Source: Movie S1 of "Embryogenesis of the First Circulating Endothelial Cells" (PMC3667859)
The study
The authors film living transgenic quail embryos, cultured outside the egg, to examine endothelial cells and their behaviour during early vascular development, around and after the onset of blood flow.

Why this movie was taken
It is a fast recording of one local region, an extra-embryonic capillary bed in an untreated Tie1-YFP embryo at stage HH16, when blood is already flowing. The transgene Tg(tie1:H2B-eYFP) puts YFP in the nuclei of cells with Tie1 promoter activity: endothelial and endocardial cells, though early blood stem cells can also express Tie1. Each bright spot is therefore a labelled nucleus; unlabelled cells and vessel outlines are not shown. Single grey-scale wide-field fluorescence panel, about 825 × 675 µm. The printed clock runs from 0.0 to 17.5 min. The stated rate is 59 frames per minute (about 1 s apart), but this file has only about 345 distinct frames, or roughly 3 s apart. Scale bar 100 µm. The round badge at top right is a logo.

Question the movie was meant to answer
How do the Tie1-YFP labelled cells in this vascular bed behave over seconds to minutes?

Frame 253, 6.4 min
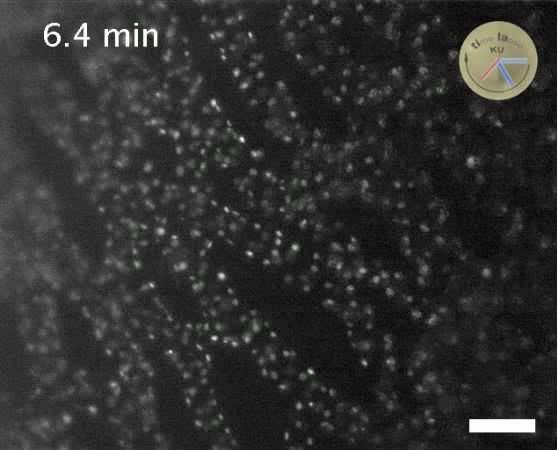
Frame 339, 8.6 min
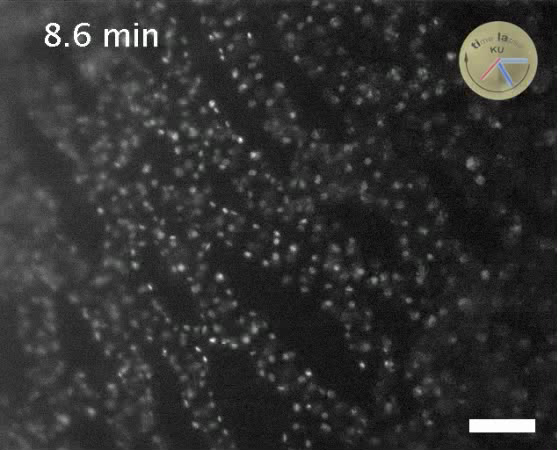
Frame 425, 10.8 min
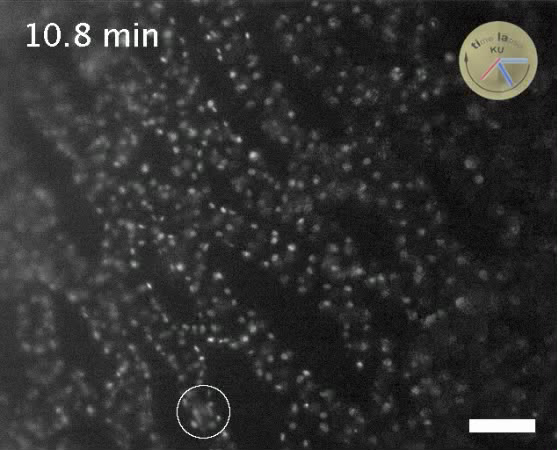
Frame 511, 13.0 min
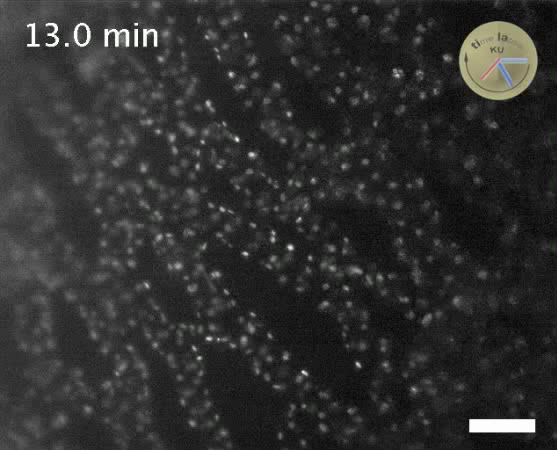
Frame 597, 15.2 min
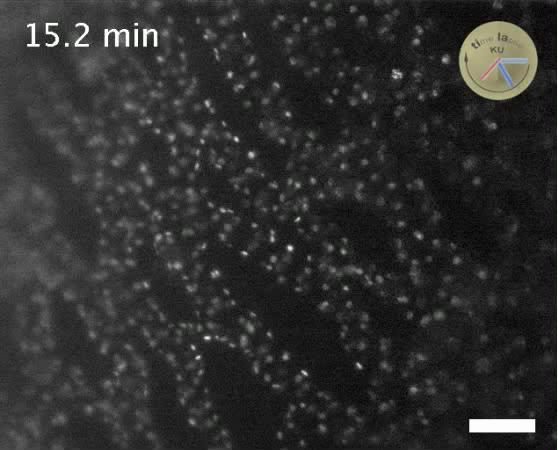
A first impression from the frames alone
A passenger cell arrests on the wall for nearly 4 min, then probably lets go. Seen: a nucleus appears at about 8.0 min, moves about 35 µm in 3 s and settles against a wall nucleus. It partly separates by 10.8 min, lies about 20 µm away at 11.7 min and is gone by 12.2 min. Inference: circulating Tie1-positive cells can adhere reversibly to endothelium. This could be a trial attachment that sometimes ends in incorporation, exploratory homing by a progenitor, or passive lodging in a slow recess.

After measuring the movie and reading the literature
Drifting cell lingers at wall, then moves on
In one live quail embryo with blood already flowing, one labelled nucleus jumped about 30 µm, landed beside a vessel-margin nucleus, crept past it for about 4 minutes and blurred away in the same direction; this is a single event that could be temporary lodging or slow rolling, and it does not show true attachment and release.

What cannot be tested comes first. The movie shows labelled nuclei only, so lumen, depth, contact and adhesion are all unseen, and the complete event was found once.

Within those limits the first reader saw something real. A search of the whole frame for spots that appear near 8 min and later vanish put this place first. A nucleus waited at the bottom edge, moved about 30 µm in one 3 s step and came to lie beside a bright margin nucleus. Light in a circle around the pair rose by about 3000 units, held for about 2.7 min, fell as the visitor reached the rim and ended near its starting level. One extra nucleus came and went. The two spots were merged for about 1.8 min, so continuity there is inferred.

"Arrest" is too strong. After landing, the visitor moved about 29 µm in 4 min, near 0.12 µm/s, the way it had come. It then shifted a few micrometres per frame while blurring. Sinking out of focus would look much the same, so release into the stream is not shown.

One measurement counts against a simple visit. The resident ended broader and dimmer than most of 39 nearby nuclei, at the 90th percentile for broadening and the 5th for brightness kept. Blending with a neighbouring blob may contribute, but a swap, with the newcomer staying and the resident leaving, remains possible at about 15%.

Repeats are thin. A second nucleus arrived in this movie in one frame and stayed at least 5.7 min, to the end, so 1 of 2 confirmed arrivals left. In the arterial movie S9, 0 of 56 detections was a clear arrival, though the detector found 89-100% of simulated ones. S10 is too coarse.

The authors already describe the ingredients: cells that jump 20-50 µm, stay for several frames and vanish; slow rolling along the lumen; and temporary trapping at bottlenecks. They do not mention this event; their circle marks another object, and Figures 3, 6 and 7 do not show it. The nearest known work is therefore the source paper itself; what is added is one example timed at 3 s resolution. Tumour-cell arrest in zebrafish is a looser analogue.

Verdict: observation confirmed as a slow passage; slow lodging or rolling about 65%; specific reversible adhesion about 12%; cause untested. A z-stack with a lumen marker and an adhesion block would decide.

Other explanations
These overlap (mechanism, identity, exit), so the figures need not sum to 1.

1. Specific reversible adhesion of a progenitor: about 0.12. For: minutes beside a wall nucleus. Against: it creeps along with its direction of travel; one event; no perturbation.

2. Nucleus swap (newcomer stays, resident leaves): about 0.15. For: merged for about 1.8 min; the departing spot is narrow (sigma about 2.3 px) and the remaining one broad; the resident is at the 90th percentile for broadening and 5th for peak retained. Against: the remaining spot is at the resident's position and circle flux returns to baseline; most neighbours dim too. If true, it would be displacement or exchange rather than release of the visitor.

3. Loss by defocus rather than departure: about 0.3. For: it widens and dims as it goes. Against: it also shifts about 8 px in the last 4 frames.

4. Wall cell moving in depth, for the arrival: about 0.03. Against: bright spot seen 30 µm away one step before, light gained in one step.

5. Different cells before and after frames 317/319: about 0.1; in this crowded field a 30 µm link over one step rests on one bright spot vanishing as another appears.

6. Mitosis of the resident about 0.01; compression artefact below 0.02 (the spot persists about 80 decoded frames and moves smoothly).

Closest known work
Nearest: PMC3667859 (source, opened). Same transgenic line and same movie; it already names jump-stay-vanish, rolling and bottleneck trapping. What is left as new is one unmentioned example with a 4 min dwell followed at about 3 s resolution.

PMC2939056 (same quail line; passages opened): endothelial movement within vessel walls and networks; the passages returned describe no transient stop of a circulating cell.

PMC8222393 (passages opened): tumour cells arrest in zebrafish embryo vessels where flow permits; a general analogue with different cells and extravasation as end point.

PMC7290801 (search opening only, not opened): circulating progenitors recruited into embryonic endocardium and coronary vessels, which is incorporation rather than transient contact.

Seven searches returned nothing closer in titles and openings.

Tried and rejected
The circled clump is a different event. Most other high-scoring S1 sites were gradual brightness or position changes. The S1 census (37 step-ups, 41 step-downs) was dominated by jittering nuclei such as (163,348), and only the strongest candidates were checked by eye, so no arrest rate is claimed. A brief spot at (389,90), about 20 s, was seen but not classed as an arrest. The first S9 pass was spoiled by a stage jump at frame 202; the second gave 0 of 56 with a spike-in control. Two-Gaussian fits cannot separate the nuclei while merged and pick up an adjacent blob. My first claim that shared dimming explains the resident's change was too strong and is narrowed.

